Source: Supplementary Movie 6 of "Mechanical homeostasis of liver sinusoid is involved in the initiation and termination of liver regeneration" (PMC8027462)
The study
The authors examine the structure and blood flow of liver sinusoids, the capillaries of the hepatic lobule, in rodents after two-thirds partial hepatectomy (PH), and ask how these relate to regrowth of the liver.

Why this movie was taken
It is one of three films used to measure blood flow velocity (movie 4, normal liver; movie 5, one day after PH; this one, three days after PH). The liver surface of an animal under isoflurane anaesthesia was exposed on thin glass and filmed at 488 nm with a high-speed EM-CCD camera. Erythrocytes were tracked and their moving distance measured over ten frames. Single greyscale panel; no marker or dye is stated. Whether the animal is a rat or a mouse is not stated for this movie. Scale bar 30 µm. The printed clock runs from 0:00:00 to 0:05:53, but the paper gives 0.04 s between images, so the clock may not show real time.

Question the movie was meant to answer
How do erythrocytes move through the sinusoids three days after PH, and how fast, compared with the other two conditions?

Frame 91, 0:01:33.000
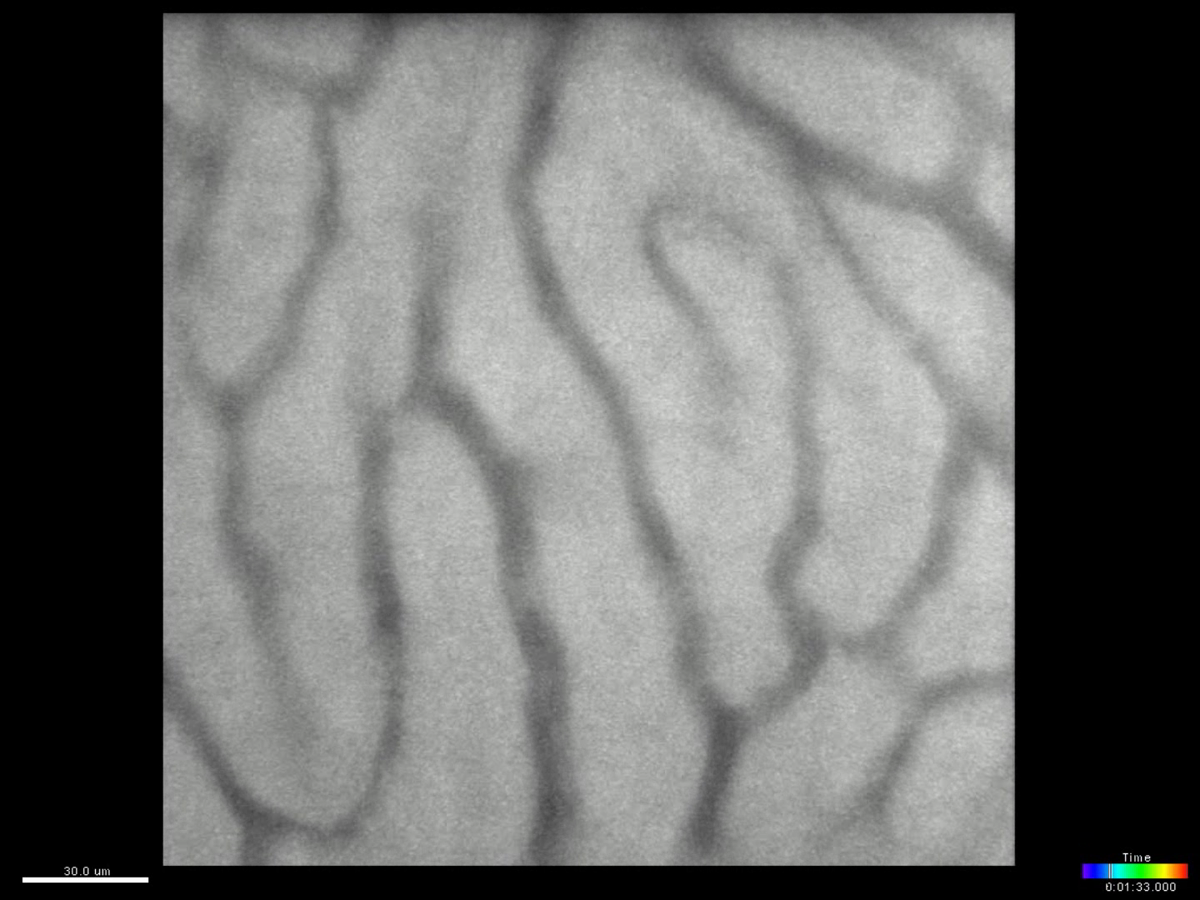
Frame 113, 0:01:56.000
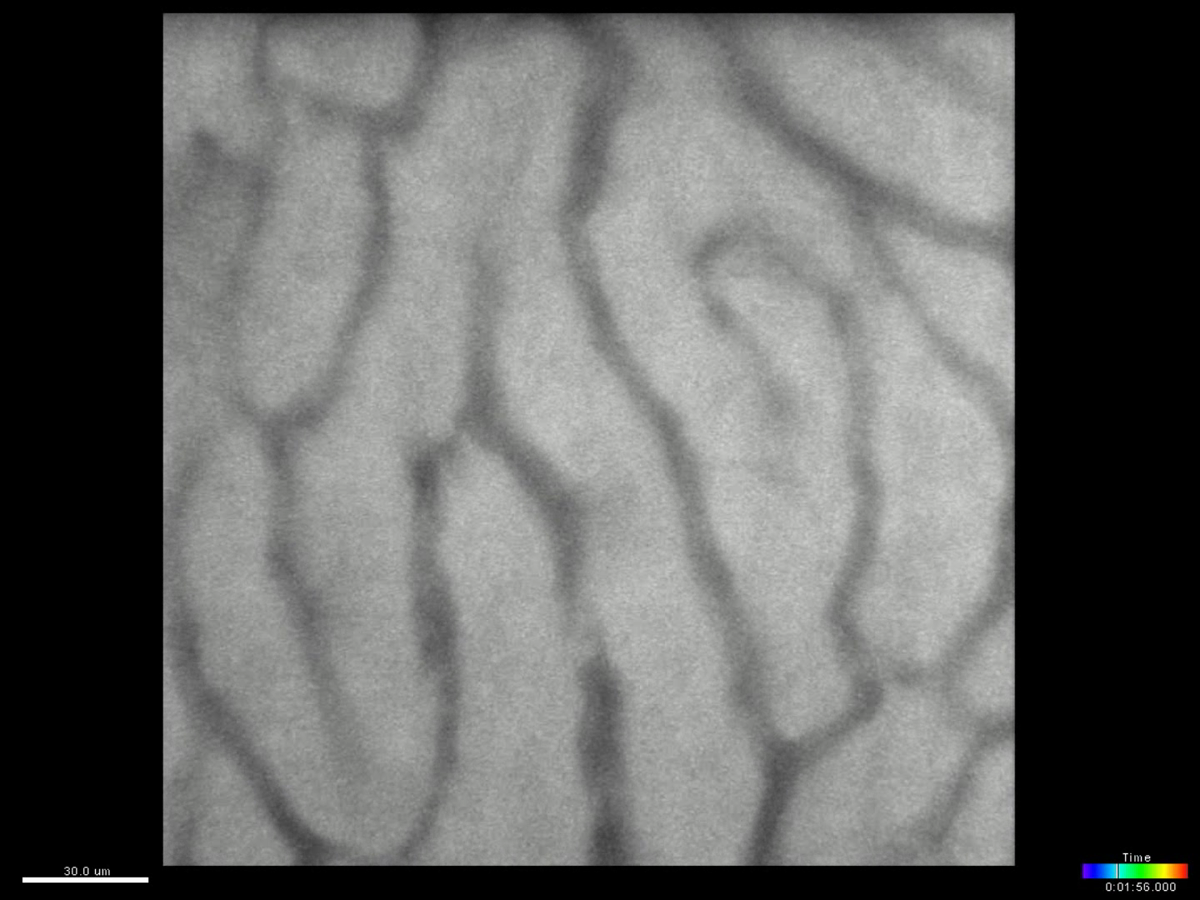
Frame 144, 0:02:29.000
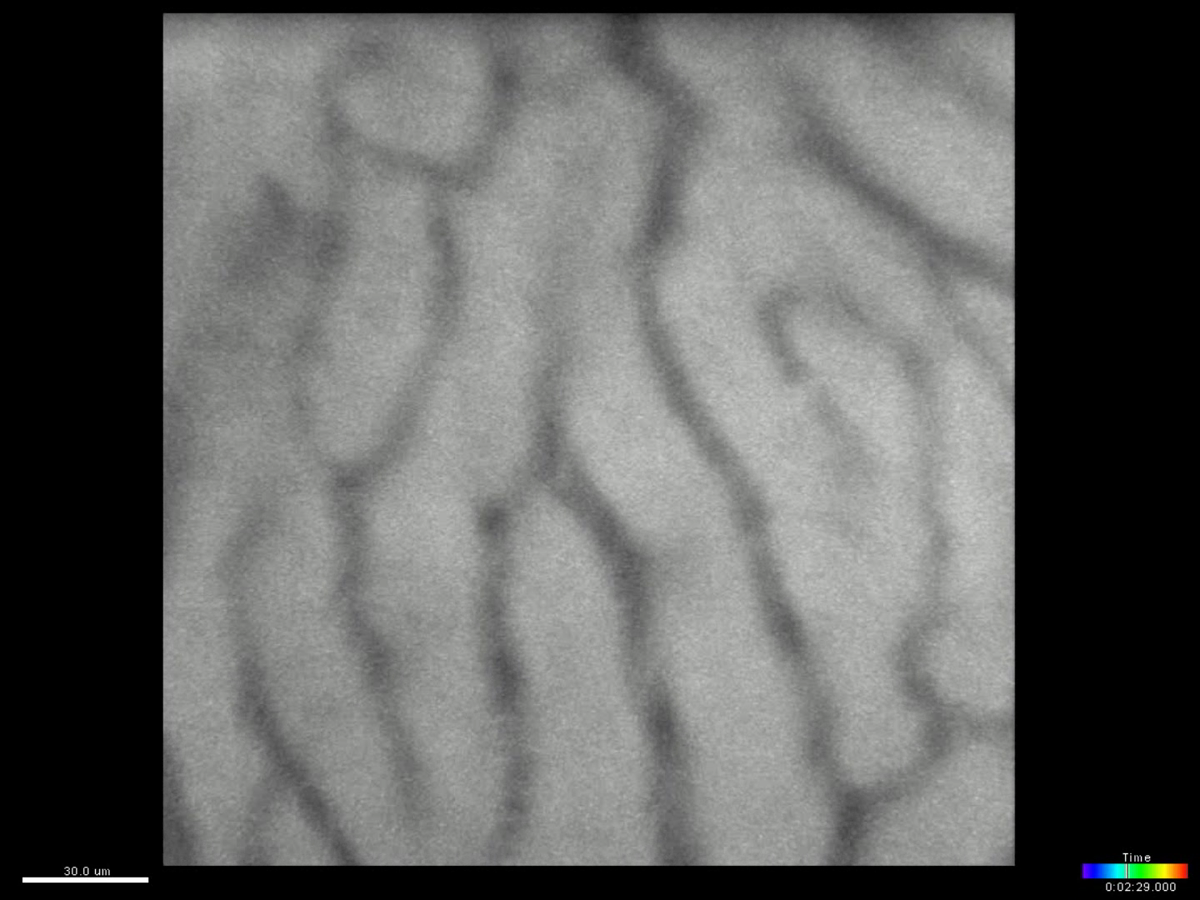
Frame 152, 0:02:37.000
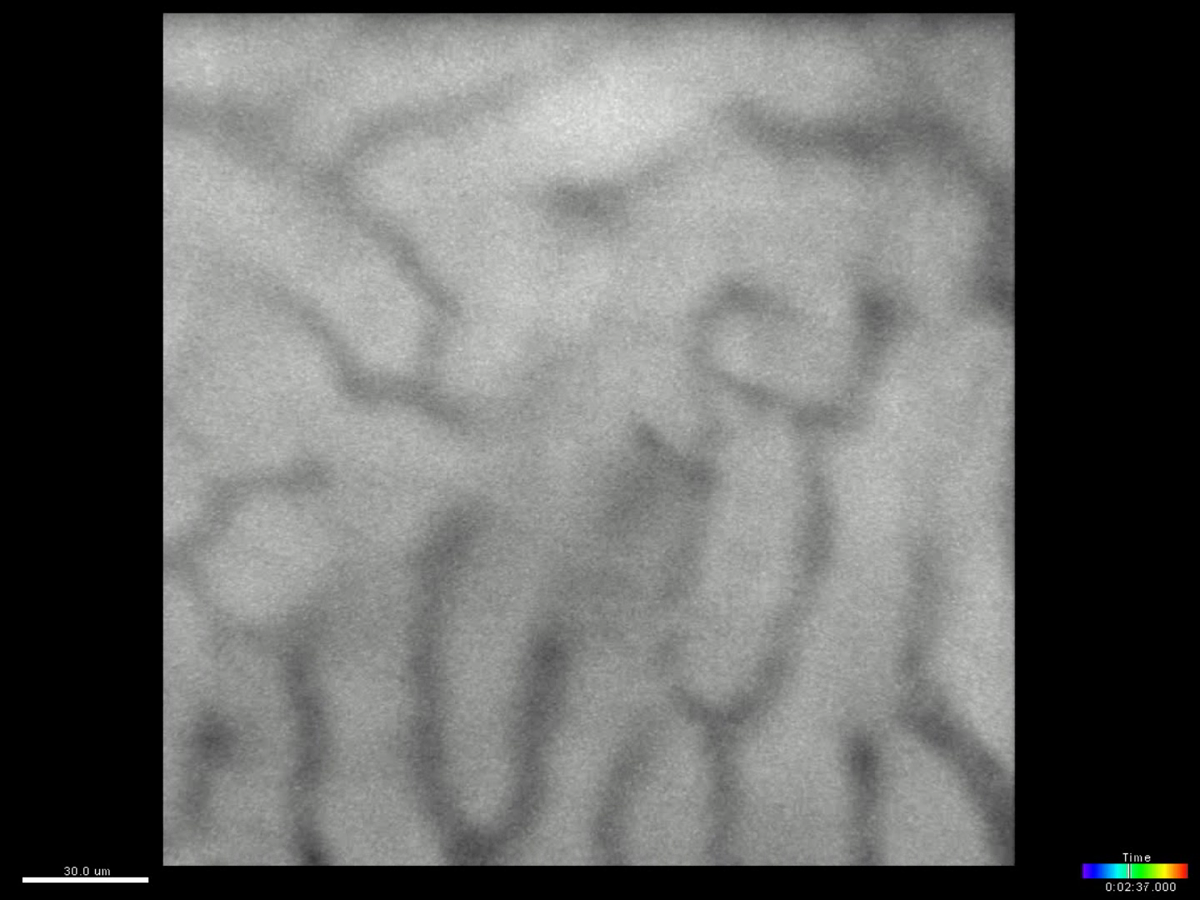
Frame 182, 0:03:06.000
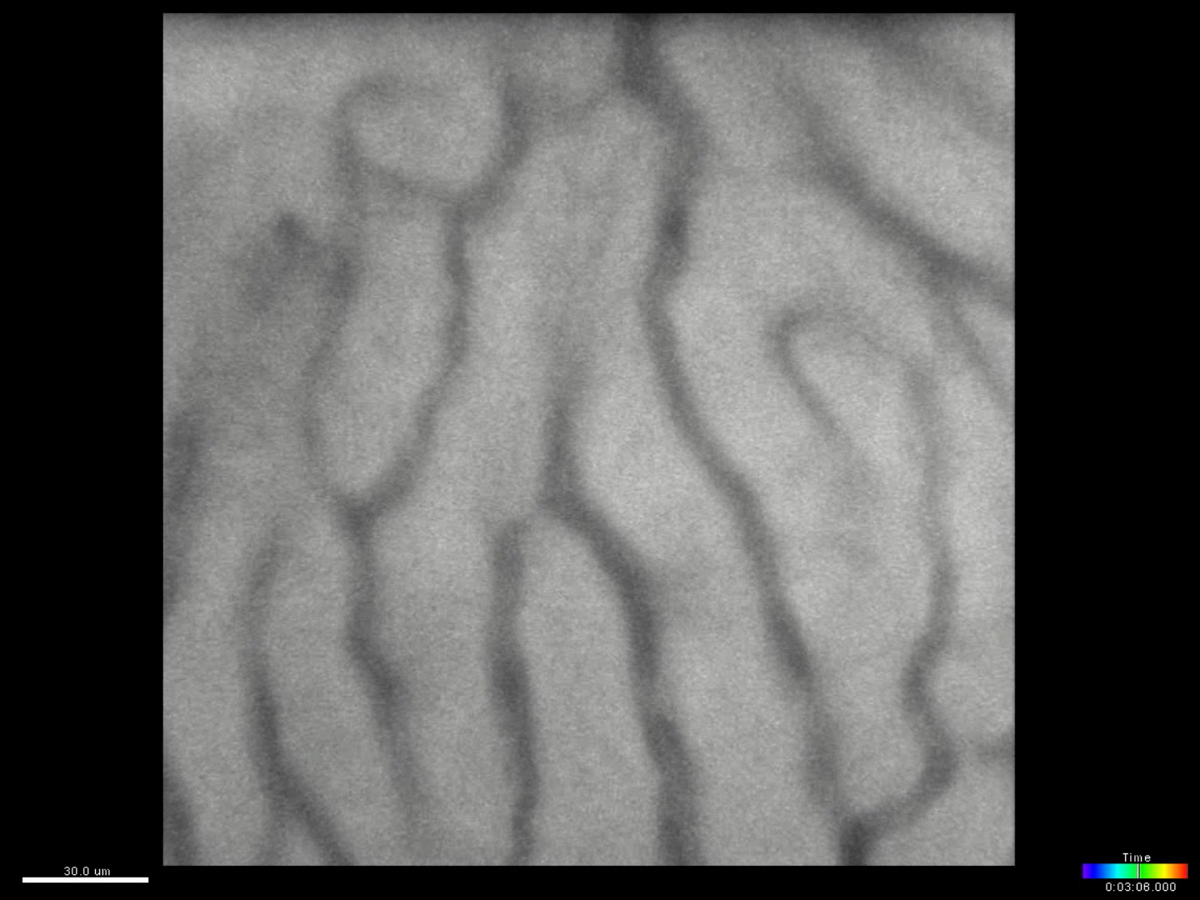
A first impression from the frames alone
Two streams converge on one point with no visible outlet, implying a hidden draining vessel. Motion-corrected tracks in the notes show blood in this limb running toward the fork and blood in the link running from the fork toward the limb's head. Both streams therefore arrive at the same place, and no in-plane vessel is seen leaving it. The head often holds a compact dark cap (for example frames 165, 175, 252, 281). A vessel turning down along the viewing axis would give a long light path through haemoglobin and so a dark spot. The inference is a deep outlet, so the surface network would be drained at points as well as through in-plane vessels. Tracking flow on the surface alone would miss this.

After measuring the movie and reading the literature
Merged liver capillary stream continues out of focus
At one junction in a regenerating liver, a fast and a slow stream of blood meet at an apparent dead end, and the fast stream can be followed a further 26 micrometres into a faint, blurred vessel that is probably deeper.

The decisive test, a depth stack, cannot be run on this file; no flow balance, and no shift null for the link, was run either. What follows concerns one junction in one film.

Blood crosses the liver lobule through a three-dimensional mesh of sinusoids, so a thin focal plane must contain vessels entering and leaving focus. The first reader noticed a place where two streams collide: the upper end ('head') of the left limb below a central fork, where a short link arrives from the fork.

The convergence is supported. After registration, blood in the limb moves toward the head at 38 px/frame (about 0.23 mm/s at 0.04 s per frame), and a signal in the link moves from fork to head at about 6 px/frame. Each sign holds in 8 of 8 testable windows, and link displacement grows as 6, 12, 18 px over one to three frames. The link is the weaker half: it is short, some neighbouring points show no lag, and a first combined path gave mixed peaks.

There is an outlet in the same film, out of focus. A faint broad band runs on from the head. The head's fluctuations reappear along it after 0.9, 1.35, 2.2 and 2.95 frames, with correlations from 0.76 to 0.43 against a null of 0.17-0.19, at 4 of 4 points in both halves, over 26 µm. Band speed is 34 px/frame overall, but 18-42 between windows. Beyond that span the correlation, 0.26-0.29, is close to the 0.26 reached at two points beside the band, and the first half often disagrees, so I do not claim it. That link blood leaves this way is also weak (r 0.33 and 0.23; link to head 0.19).

The reader's hidden outlet is therefore supported, with changes. It leaves obliquely, not straight down as far as can be seen, and that it is deeper is inference. The dark cap is no evidence: mid-limb is as dark. Drainage of the surface network 'at points' is untested. By eye in lag maps, the stem top leaves focus with flow going in, while the left tail and hook are places where blood emerges.

Repetition: 0 of 2 other movies show a proven convergence. Movie 5 shows two likely focus crossings; movie 4 is inconclusive.

The source paper already draws two-inflow confluences and inter-layer transfer vessels from casts (Fig. 1f, k) and uses such films for speed (Fig. 2f, g). Supplementary pictures were not viewed. Interconnecting sinusoids are known from micro-CT. What remains is one living example with measured directions: ordinary anatomy, low interest.

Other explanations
(a) Vertical drop along the viewing axis, cap = long light path (first reader): disfavoured because the signal continues sideways for 26 µm and the cap is no darker than mid-limb; a short steep piece or a second, vertical outlet cannot be excluded without depth or a flow balance. 0.06.
(b) Link and limb run the same way, or link direction is aliased or blurred: disfavoured by link displacement growing 6, 12, 18 px, but the link is short, some neighbouring pairs show zero lag, and no null was run. 0.03.
(c) Band is blur or scatter from head or stem: disfavoured, blur has zero lag and the stem signal goes up the stem; it may explain the r 0.26 at off-band points. 0.02.
(d) Residual tissue or focus motion: would not give rising lags at four points in both halves. 0.01.
(e) True dead end or plug: disfavoured by sustained movement through the head. 0.01.

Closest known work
Nearest opened: PMC8027462 itself (passages, Figs 1, 2). Same: confluences and inter-layer transfer vessels in three dimensions. Differs: static FITC-gelatine casts, no measured direction at a living node. PMC3702620 (passages opened): interconnecting sinusoids by micro-CT in fixed mouse liver; no flow. PMC3932198 (passages opened): intravital sinusoid diameter and flow; no junction or depth analysis in passages read. PMC7351228 (not opened; abstract opening): sinusoids as a three-dimensional plexus. Left as new: measured directions at 1 living confluence and lag-tracing of its stream 26 µm out of focus. Seven searches only, so absence in print is weakly tested.

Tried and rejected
Path through link plus limb: mixed peaks, segments run in different directions; measured separately. Whole-limb speed 20 px/frame against 38 in the upper limb. Head signal upstream is lost by (225,610) (peak at the edge of the lag range, r 0.21). Accidental refocusing frames 44-47, 145-148, 253-258: band never sharp. Several movie 5 seeds spoiled by residual motion; outlier filter flagged no frame. Movie 4 tip undecided. Dark cap dropped as evidence. Band beyond (218,280) dropped as evidence.

